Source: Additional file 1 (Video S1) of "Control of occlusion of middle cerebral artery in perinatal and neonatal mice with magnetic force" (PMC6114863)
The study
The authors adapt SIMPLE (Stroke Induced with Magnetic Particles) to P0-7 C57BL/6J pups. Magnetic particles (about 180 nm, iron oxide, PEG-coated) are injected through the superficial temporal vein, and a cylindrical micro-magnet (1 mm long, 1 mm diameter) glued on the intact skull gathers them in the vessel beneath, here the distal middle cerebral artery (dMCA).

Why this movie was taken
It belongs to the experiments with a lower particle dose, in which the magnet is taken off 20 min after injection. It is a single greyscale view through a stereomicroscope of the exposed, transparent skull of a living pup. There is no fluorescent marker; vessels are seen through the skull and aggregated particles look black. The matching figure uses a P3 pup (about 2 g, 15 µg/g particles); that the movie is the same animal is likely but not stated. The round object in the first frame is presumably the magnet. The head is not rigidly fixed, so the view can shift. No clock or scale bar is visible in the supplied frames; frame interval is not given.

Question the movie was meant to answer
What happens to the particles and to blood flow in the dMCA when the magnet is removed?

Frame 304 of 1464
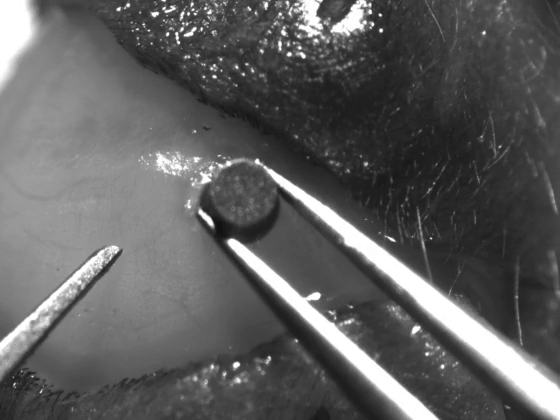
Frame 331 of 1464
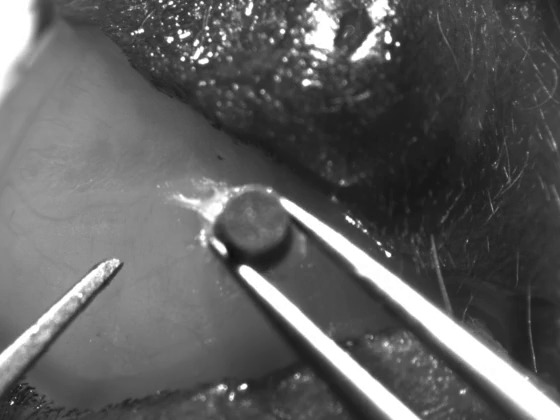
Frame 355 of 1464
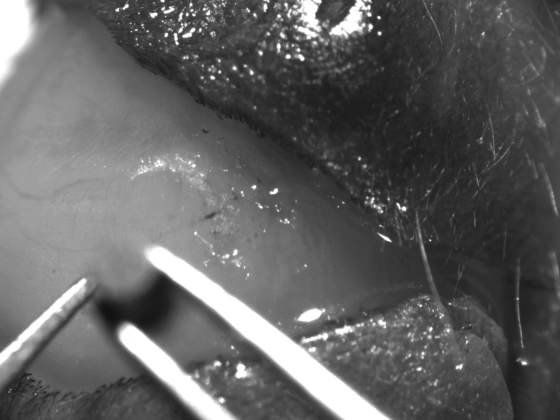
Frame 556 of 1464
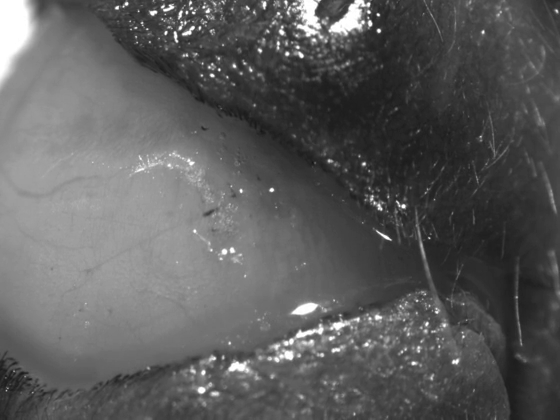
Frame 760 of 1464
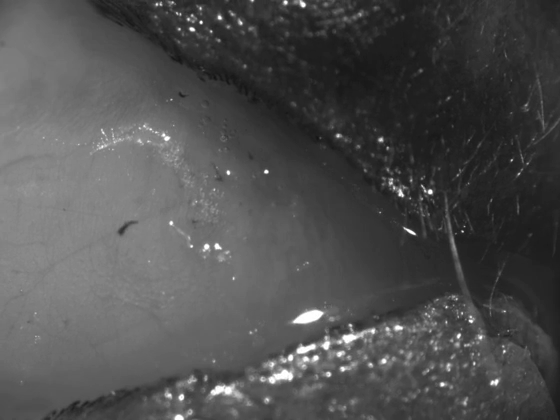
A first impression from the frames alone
Dark material travels beyond the plug while the plug is still in place. Seen: soon after the magnet leaves, a compact speck runs outward along the vessel. A fainter, longer patch follows, settles at the division, splits between the daughters and clears, all while the plug stays fixed. So blood was moving there before the visible plug was released. Inference: the plug leaks or occupies only part of the lumen, or blood joins from a side branch or collateral beyond it. 'Plug still visible' would then not mean 'vessel occluded'. The patch may be loose particles or packed red cells.

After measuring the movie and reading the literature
Fragments pass beyond a plug before it moves
In one mouse pup, after the magnet was lifted off a brain artery, two dark pieces drifted along the artery beyond a particle plug that was still fixed, and one of them, probably broken off the plug's downstream end, divided at the next fork about eight seconds before the plug itself slid away.

What cannot be tested comes first: this is one greyscale movie of one pup, with about one distinct image per second and no flow measurement. Whether the artery leaked during the 20-minute occlusion, and whether later flow came through the plug or by another inlet, stay open.

What is seen is sound. After the magnet leaves, the black plug stays on its seat. Corrected for drift and for a 1.24-fold zoom at frame 658, it stays within about half a pixel to frame 730, then jumps about 29 pixels. While it is fixed, 2 of 2 dark objects tracked in the vessel beyond it move distally. A compact speck runs about 77 pixels (roughly 1 mm) into a daughter, then pauses for five images before vanishing. A larger patch runs 17-27 pixels per image to the division, nearly stops, and becomes two pieces, one in each daughter, which fade.

The patch probably came from the plug. A grey tag on the plug's downstream tip, present in three images, is gone in the image in which the patch appears. The same measure gives 294-409 for the tag and 268-465 for the patch: similar, but too variable to be a mass balance. The side branch nearby shows nothing dark one image earlier. Against this, the patch is first seen at that branch, after an unseen 50-pixel gap, and some tip darkness returns later. The speck's origin is unknown; a faint spot also moves in a second vessel, so stray aggregates exist.

The departing magnet hung over the distal vessel and may have loosened the tip. It explains less well a patch that leaves about two seconds after the magnet is out of view and divides between two vessels. Slow distal flow is the best account of the motion; particles and packed cells cannot be told apart.

So the first reader's observation holds, and the inference holds only after magnet removal: a visible plug did not mean still fluid beyond it. No specks appear in four usable magnet-on images, two of them blurred, which says little about flow.

The paper marks only the main aggregate, and Fig 5c skips from 1 to 15 s. Fig 6a shows dividing dark material in another pup; Figs 2 and 4 show fixed high-dose aggregates. A later paper building on the method found that a low dose did not produce the flow fall of a high dose, and residual flow beyond clots is known in patients. What is left as new is the order of events in a single plug: a modest new case of a known kind.

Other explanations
1. Patch enters from the side branch at (157,240), where it is first seen and tilted. For: position, and the missing 50 px. Against: tip tag lost in the same step; nothing dark in the branch one image earlier, though at 1 image/s a fast entry would be missed. ~15%.
2. Another inlet beyond the plug drives the flow while the piece comes from the tip. Not excluded; ~35%.
3. Departing magnet. It hung over the distal vessel at f355-376; its position after it leaves view is unknown. Sole driver ~7%; loosening the tip, plausible. It may account for the speck's start, since the speck is already 129 px along when first seen.
4. Packed red cells, not particles. Not separable in greyscale; ~20%.
5. Specks arriving from elsewhere: a faint spot also moves in a second vessel, (92,217) to (85,218), f415-439, so not every moving spot need come from this plug. For the speck this is open.
6. Vasomotion or recoil without through-flow: ~8%.
7. Drift, zoom or repeated frames: rejected.

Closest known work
Nearest: PMC8850623 (opened), later work building on this method. Same: SIMPLE at 6 mg/kg failed to give the >50% flow fall that 80 mg/kg gave; an aggregate that did not fully obstruct a venous sinus dispersed over >30 s after magnet removal. Differs: magnetised red cells in a sinus, no piece tracked past a fixed arterial plug; the dose here (likely 15 ug/g) lies between.
PMC8795216 (opened): antegrade and/or retrograde flow beyond clots in 30 patients.
PMC7990195 (abstract only): models micro-emboli shed during thrombectomy.
PMC6114863 (source, read).
Left as new: in 1 pup, the order of events - piece leaves tip, divides, then plug slides.

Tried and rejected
Drift or registration artefact: rejected. My first registration of f658-721 failed because the view is enlarged x1.24 there; redone with 3 landmarks it shows the plug fixed to f730. A single-template attempt failed on the enlarged frames and is not used. Strict mass balance between tag and patch: not supported, only similar size. Earlier late-fragment speeds of 20-36 px/s are in enlarged pixels; corrected ~16-29. The single f712 detections in a check are misregistration residue. Magnet-on f292: response at (190,221), beside magnet and tool, discarded. That all specks come from the plug: not supported. Flow during the magnet-on period: not testable.

